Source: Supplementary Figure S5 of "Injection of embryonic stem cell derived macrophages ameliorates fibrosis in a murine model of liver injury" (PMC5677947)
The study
The authors make macrophages from mouse embryonic stem cells in culture, compare them with mouse bone marrow-derived macrophages, and test them in mouse models of liver injury and of liver macrophage depletion.

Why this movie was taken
It is one of three movies (S5 to S7) of the live phagocytosis assay. Macrophages on a 96-well plate were stained, given pHrodo Green zymosan bioparticles just before imaging, and filmed on an Operetta high-content system at 40x. Blue is NucBlue (nuclei); red is CellMask deep red (plasma membrane stain); green is pHrodo, which fluoresces only in an acidic environment such as that inside cells. The colours are matched to the dyes from their names. Single panel, one frame every 5 min, clock printed from 0 to 140 min; no scale bar. The caption does not say which macrophages these are: bone marrow-derived or embryonic stem cell-derived is likely, but this is unsure, as is any treatment.

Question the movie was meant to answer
Do these macrophages take up the particles, how many cells do so, and at what rate?

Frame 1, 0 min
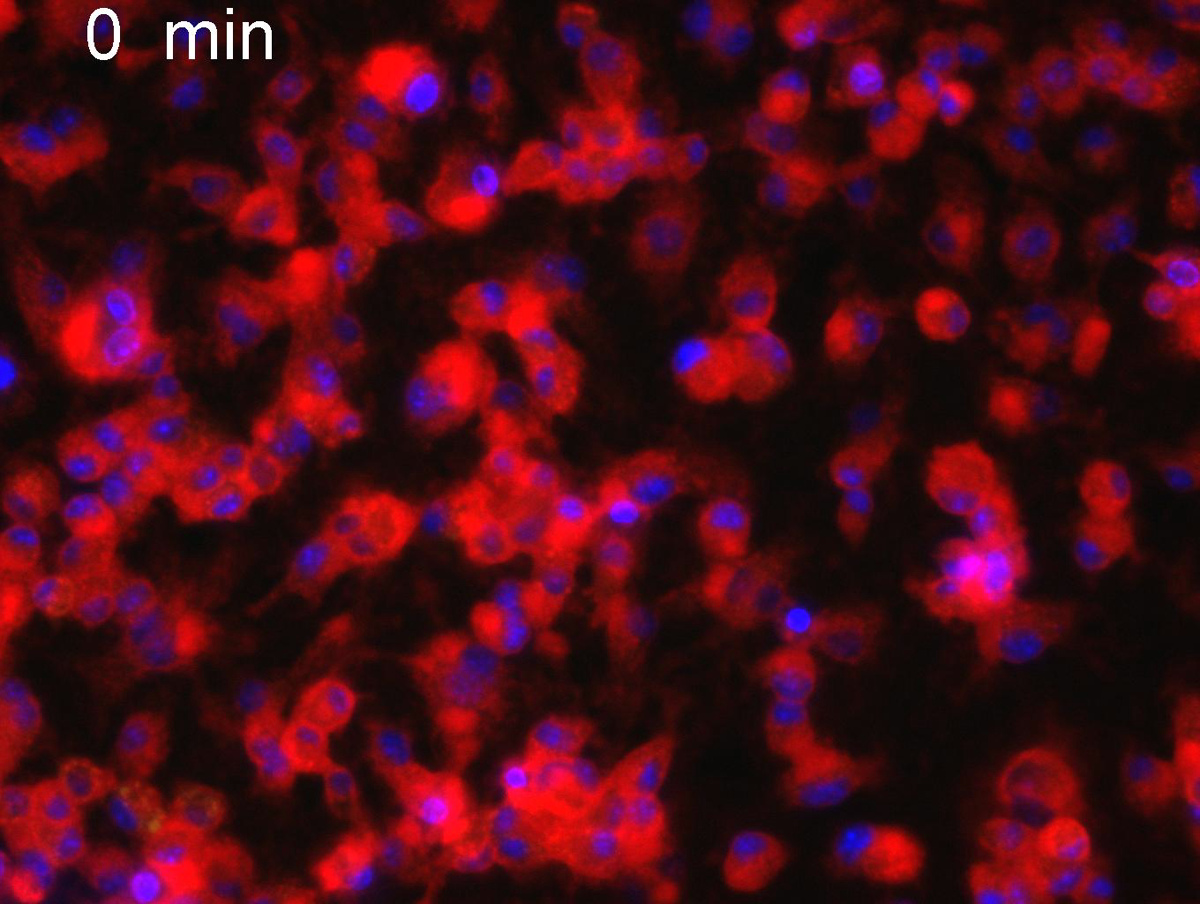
These are cultured mouse macrophages, professional phagocytes about to be fed zymosan, the glucan- and mannan-rich wall of yeast. In macrophages generally, receptors such as Dectin-1 bind these particles, actin drives membrane around them, and the sealed phagosome is acidified by the V-ATPase and by fusion with endosomes and lysosomes. pHrodo brightens only as pH falls, so its signal will report uptake plus acidification, lagging behind binding and engulfment.

At 0 min the cells have essentially not begun to acidify cargo: pHrodo is almost absent, apart from a faint speckle over a few clustered cells near the lower left edge, which could be the earliest particles or background. Particles may already be touching cells, but they would be nearly dark at neutral pH.

The population is dense and varied, with small rounded cells in clumps, larger cells with off-centre nuclei, and a few spread or elongated cells with thin processes. CellMask fills cell bodies and is often strongest beside the nucleus, so some dye has probably already entered by endocytosis, though out-of-focus surface membrane adds to it. Several cell bodies contain two or three nuclei, through fusion, incomplete division or simple overlap. A few small, intensely NucBlue-stained nuclei are probably condensed, dying cells, which would not be expected to feed.

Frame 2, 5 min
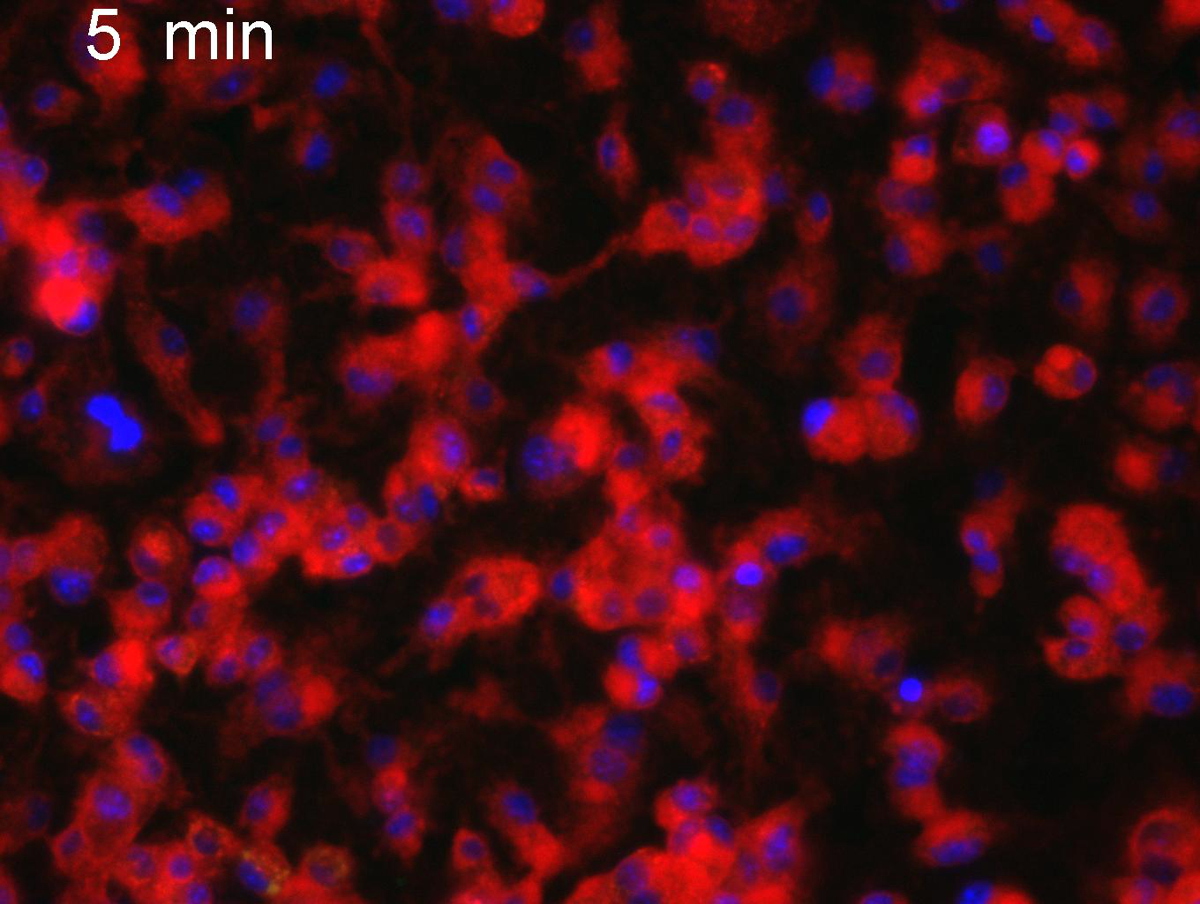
The macrophages show no clear rise in phagosome acidification in these first 5 min, as expected while particles are still settling, binding and being engulfed. The faint pHrodo speckle stays with the same two cells near the lower edge. It is therefore cell-associated rather than fixed background, but it has not clearly brightened, so it could be early cargo or autofluorescence.

Almost every cell is displaced by the same distance in the same direction, so the field was repositioned and this is not migration. Once that is allowed for, most cells keep their neighbours and shapes. However, several large, round, strongly CellMask-stained cells, many with bright nuclei, are gone from their places. One has uncovered a thin process bridging two adherent groups. These were probably loosely attached or dying cells resting on the layer, dislodged by plate movement or medium flow. The remaining adherent cells are the likelier feeders.

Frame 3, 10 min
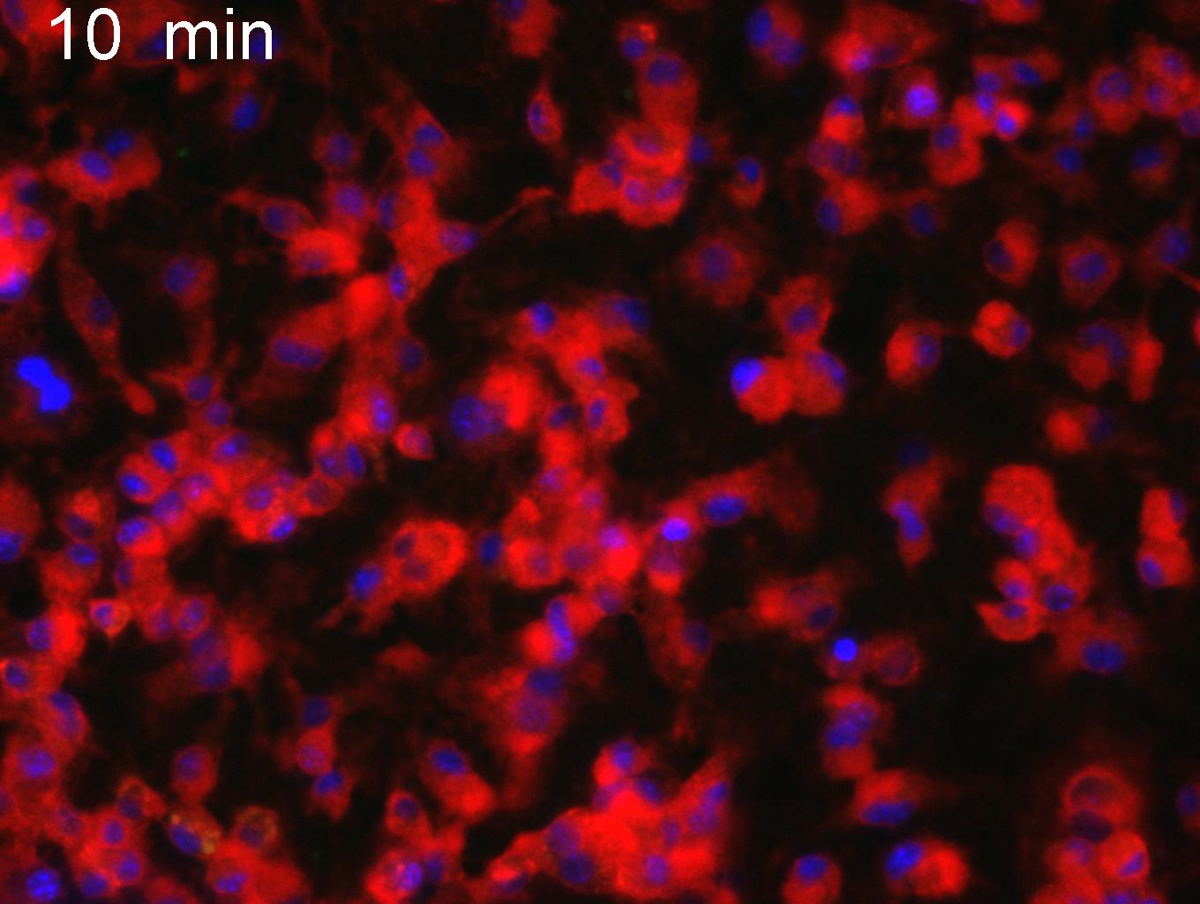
The macrophages are still at the stage before widespread phagosome acidification, but they are remodelling their edges. After allowing for another shift of the whole field, pHrodo remains as faint speckle over the same two cells near the lower edge, without a convincing rise. A separate faint pHrodo speck lies off the cell bodies in the upper left. It may be a drifting zymosan particle, weakly fluorescent even outside a cell, so a speck alone does not prove uptake.

The thin process bridging two groups now looks kinked, thicker near its far end and barely joined to the upper group, so its cell is probably releasing or retracting it. In the central group, a smooth margin has become notched and a neighbouring cell has a more lobed edge. Actin-driven ruffling would do this within minutes and would help the cells contact particles, but it is also normal macrophage behaviour, so it cannot be credited to zymosan, and no particle is seen being engulfed.

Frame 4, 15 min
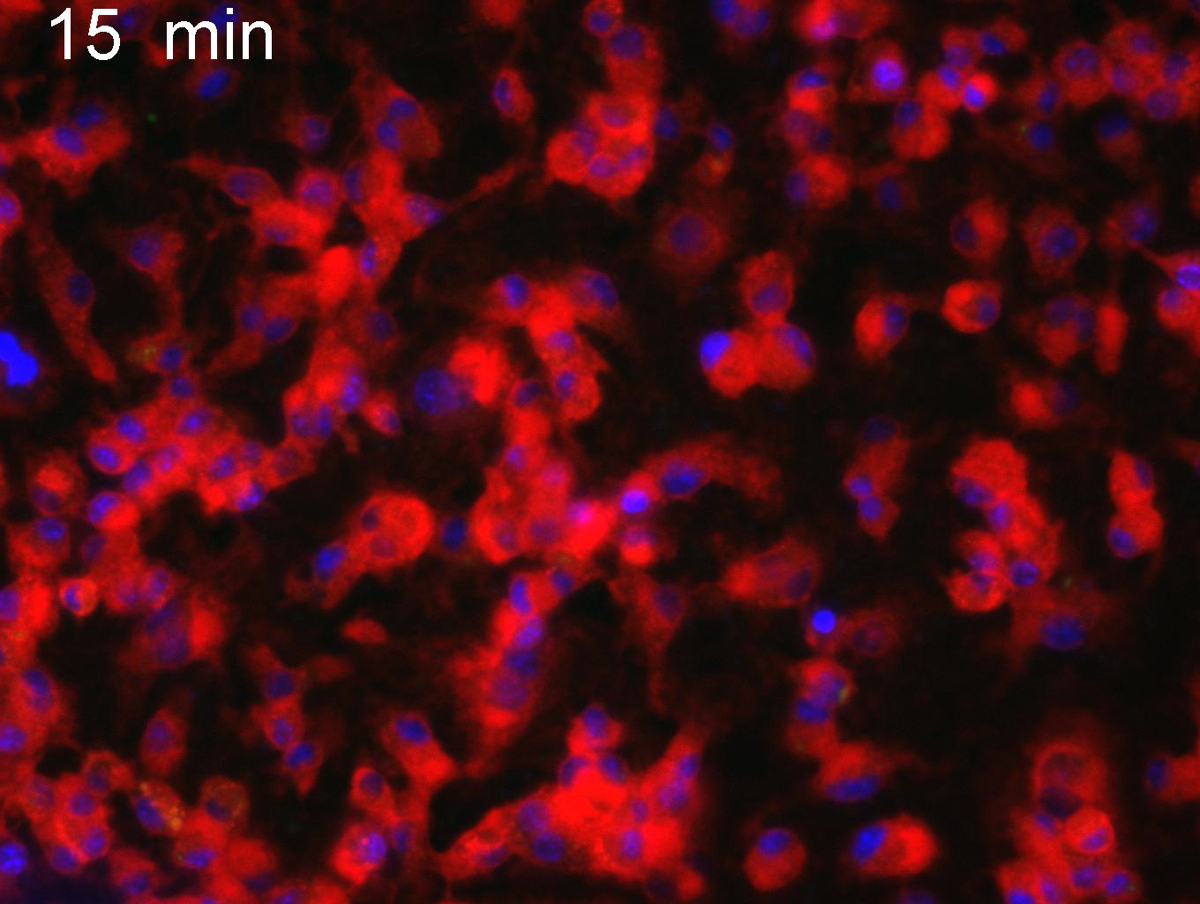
The macrophages now show the first probable acidified cargo beyond the original cells near the lower edge. About ten discrete pHrodo puncta, absent at 10 min, lie over or beside scattered cells: one just above the left-hand cluster, one in the short chain below the small, intensely NucBlue-stained nucleus right of centre, and one at the lower right edge of the layer. They are weak but clearly above background, and the best match the original speckle. If they are phagosomes, binding, engulfment and early proton pumping took at most 15 min; in RAW264 macrophages, zymosan-filled cups form within a few minutes (PMC4502309). Some could still be surface-held. The original speckle itself has not brightened since the start, so autofluorescence now explains it better than cargo does.

The off-cell speck moves about a third of a nuclear diameter relative to its neighbours, roughly toward a dim nucleus. A thin cell may be drawing it in, but slow drift would look the same.

Cell edges stay active: a small rounded cell left of centre has elongated and now touches the adjacent group, and a central cell's margin has drawn into a point, probably through actin remodelling. The bridging process has straightened and still reaches toward the upper group, which weakens my earlier reading that it was being released.

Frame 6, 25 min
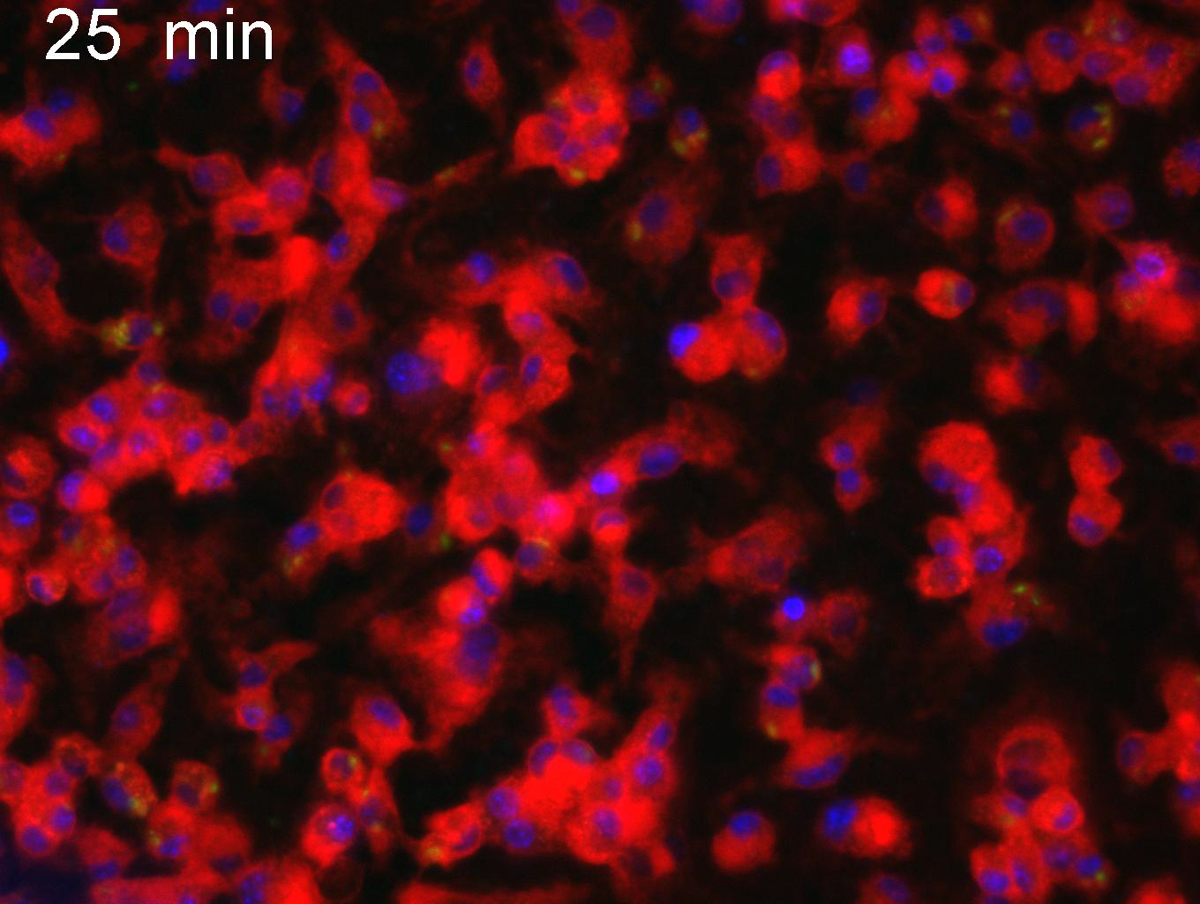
The macrophages have now begun acidifying cargo in earnest. pHrodo rises progressively from 15 to 25 min, and about 50 discrete puncta mark some 30 to 40 scattered cells, several in arcs beside the nucleus. The cell above the left-hand cluster and the one at the lower right edge of the layer, both faint at 15 min, have brightened in place, favouring uptake over mere settling. This fits phagosomes sealing, acquiring V-ATPase and fusing with endosomes and lysosomes, though none of those steps is resolved here.

Uptake is uneven. Neighbouring cells differ, and many remain dark, perhaps through chance particle contact or differing receptor levels. Strong CellMask signal in the thick clumps could also hide weak pHrodo there, so a count now would be a minimum.

Puncta at the central group's margin and along the bridging process may be particles held at the surface. The off-cell speck keeps creeping toward the dim nucleus without brightening. Below the central group, a cell has fanned out a broader sheet, probably by actin-driven spreading, but shows no obvious cargo.

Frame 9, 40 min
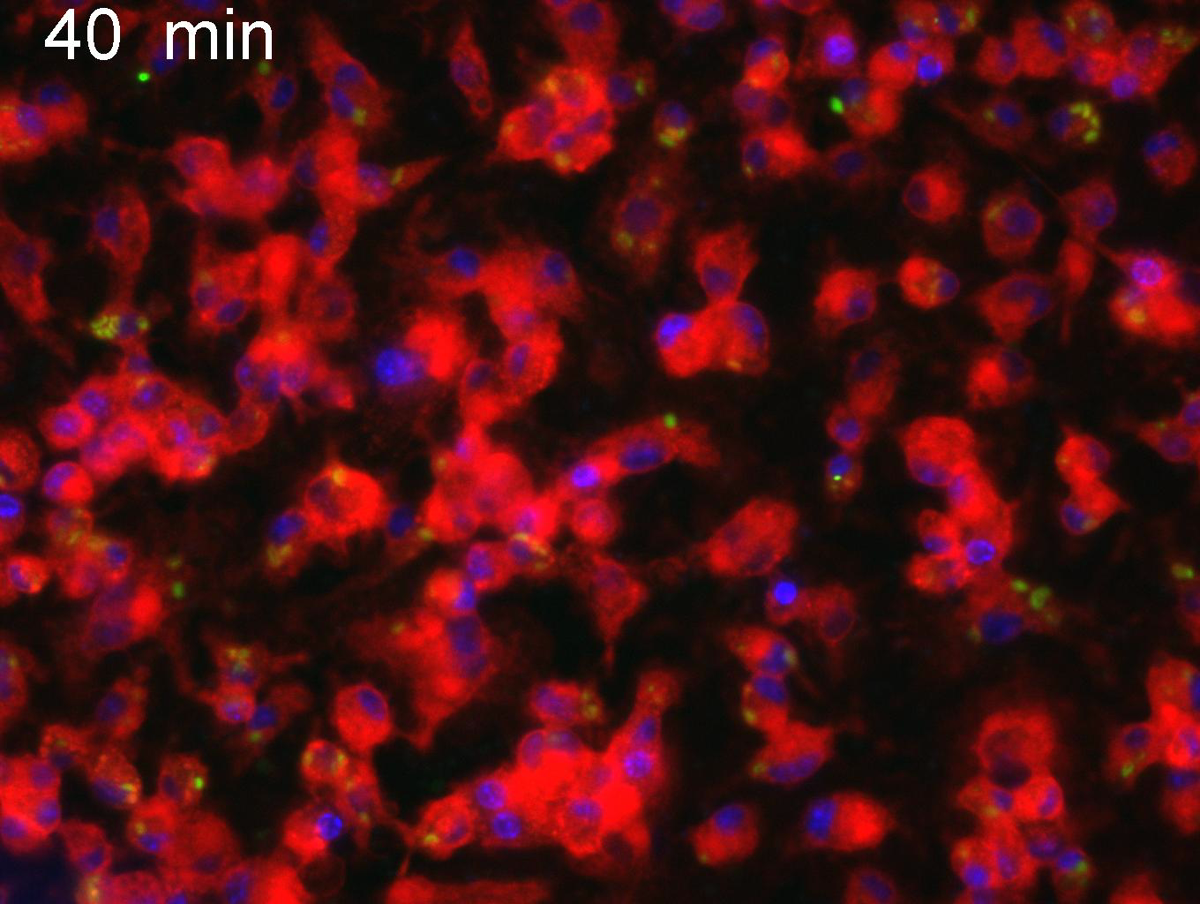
The macrophages are now acidifying cargo on a broader front: cells already carrying pHrodo have brightened, and puncta have appeared in others. The count of puncta roughly doubles to about 110, in perhaps 50 cells. One cell near the upper right edge has a near-ring of puncta around its nucleus, consistent with several phagosomes gathering there. In other macrophages, dynein carries maturing phagosomes inward along microtubules, where they meet more lysosomes (PMC4752818; PMC5719076).

The bridging cell gives one clear sequence. Its process lets go of the upper group and shortens mainly between 30 and 35 min, while its punctum moves from mid-process to beside the nucleus by 40 min. Actomyosin contraction probably drives the retraction, but the particle could travel inside or on the surface. My 10 min reading of release was therefore early rather than wrong.

The off-cell speck gives another. It moves nearly one more nuclear diameter toward the dim nucleus, mostly by 30 min, then settles beside it and brightens about eightfold by 40 min. A thin, weakly stained cell has probably drawn the particle in and then acidified it, so this one cargo turned bright within about 15 min. Many cells remain dark.

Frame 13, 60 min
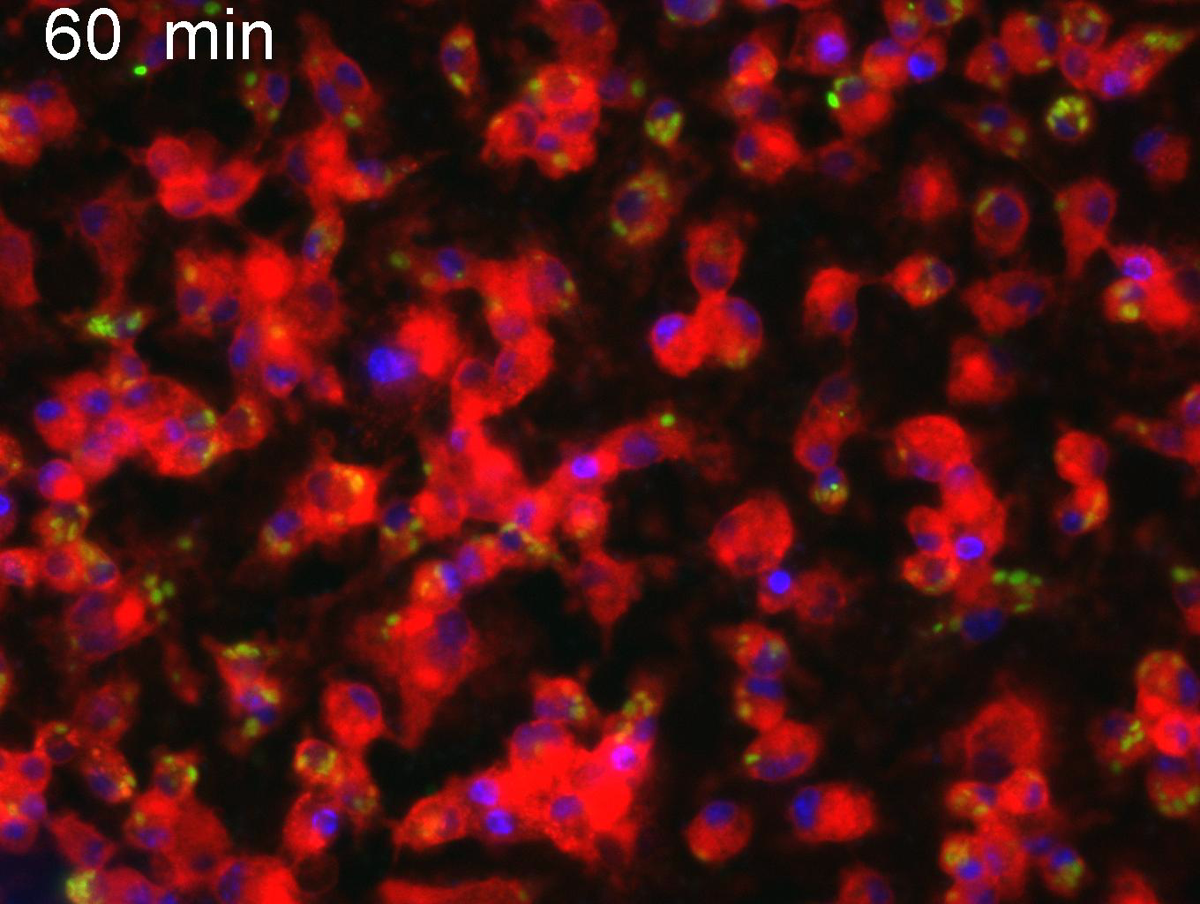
The macrophages are now loading up as well as starting to feed: over these 20 min, pHrodo climbs steadily, more cells turn positive, and many already-positive cells gain further puncta. At the tip of the lower central group, one cell goes from faint specks to a string of distinct puncta reaching back toward its nucleus. A small cell with one bright punctum right of centre gains a cluster beside it. This fits repeated uptake, although particles engulfed earlier may only now be acidifying enough to show.

Some feeding cells also become compact. The cell with the near-ring of puncta rounds up with its cargo packed around the nucleus, and a spindle-shaped cell near the top edge draws in its tail as puncta appear. Actomyosin contraction probably drives this, but a link to feeding is unproven.

Uptake remains uneven. The large oval cell right of centre rounds but stays dark, while the elongated central cell keeps one nearly stationary punctum at its margin, possibly surface-held.

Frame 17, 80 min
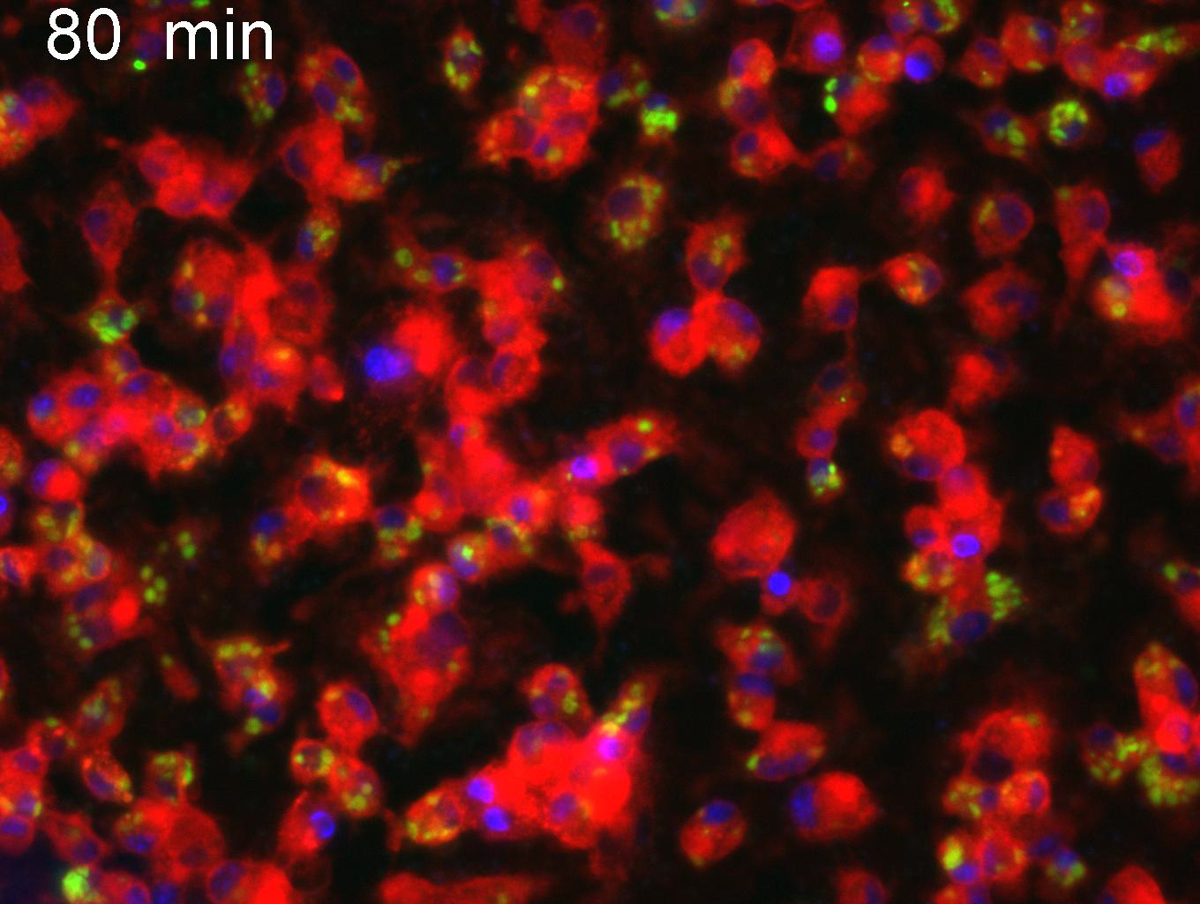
The macrophages are still adding acidified cargo, and the rise in pHrodo from 60 to 80 min is steady with no plateau. Much of it comes from cells already feeding: a large round cell above centre turns from patchy to a ring of discrete puncta around its nucleus, the cell beside the right-hand column expands its cluster, and a multinucleate cell left of centre, which has carried marginal puncta since about 30 min, gains many more. Ongoing uptake, delayed acidification of earlier cargo, or both would explain this. New cells also join, including the upper cell of the central trio. Probably two thirds or more now show some cargo.

A cell at the left, until 75 min a stretched string of particles, draws them into a compact cluster over its nucleus by 80 min, probably by contracting and pulling phagosomes inward. The elongated central cell's marginal punctum moves toward the nucleus as its tip withdraws, so my surface-held reading is now less likely, though not excluded.

The large oval cell changes shape and, dark until 70 min, shows a first faint punctum near one margin at 75 to 80 min. It may be beginning to feed weakly, or a particle may be held at its surface.

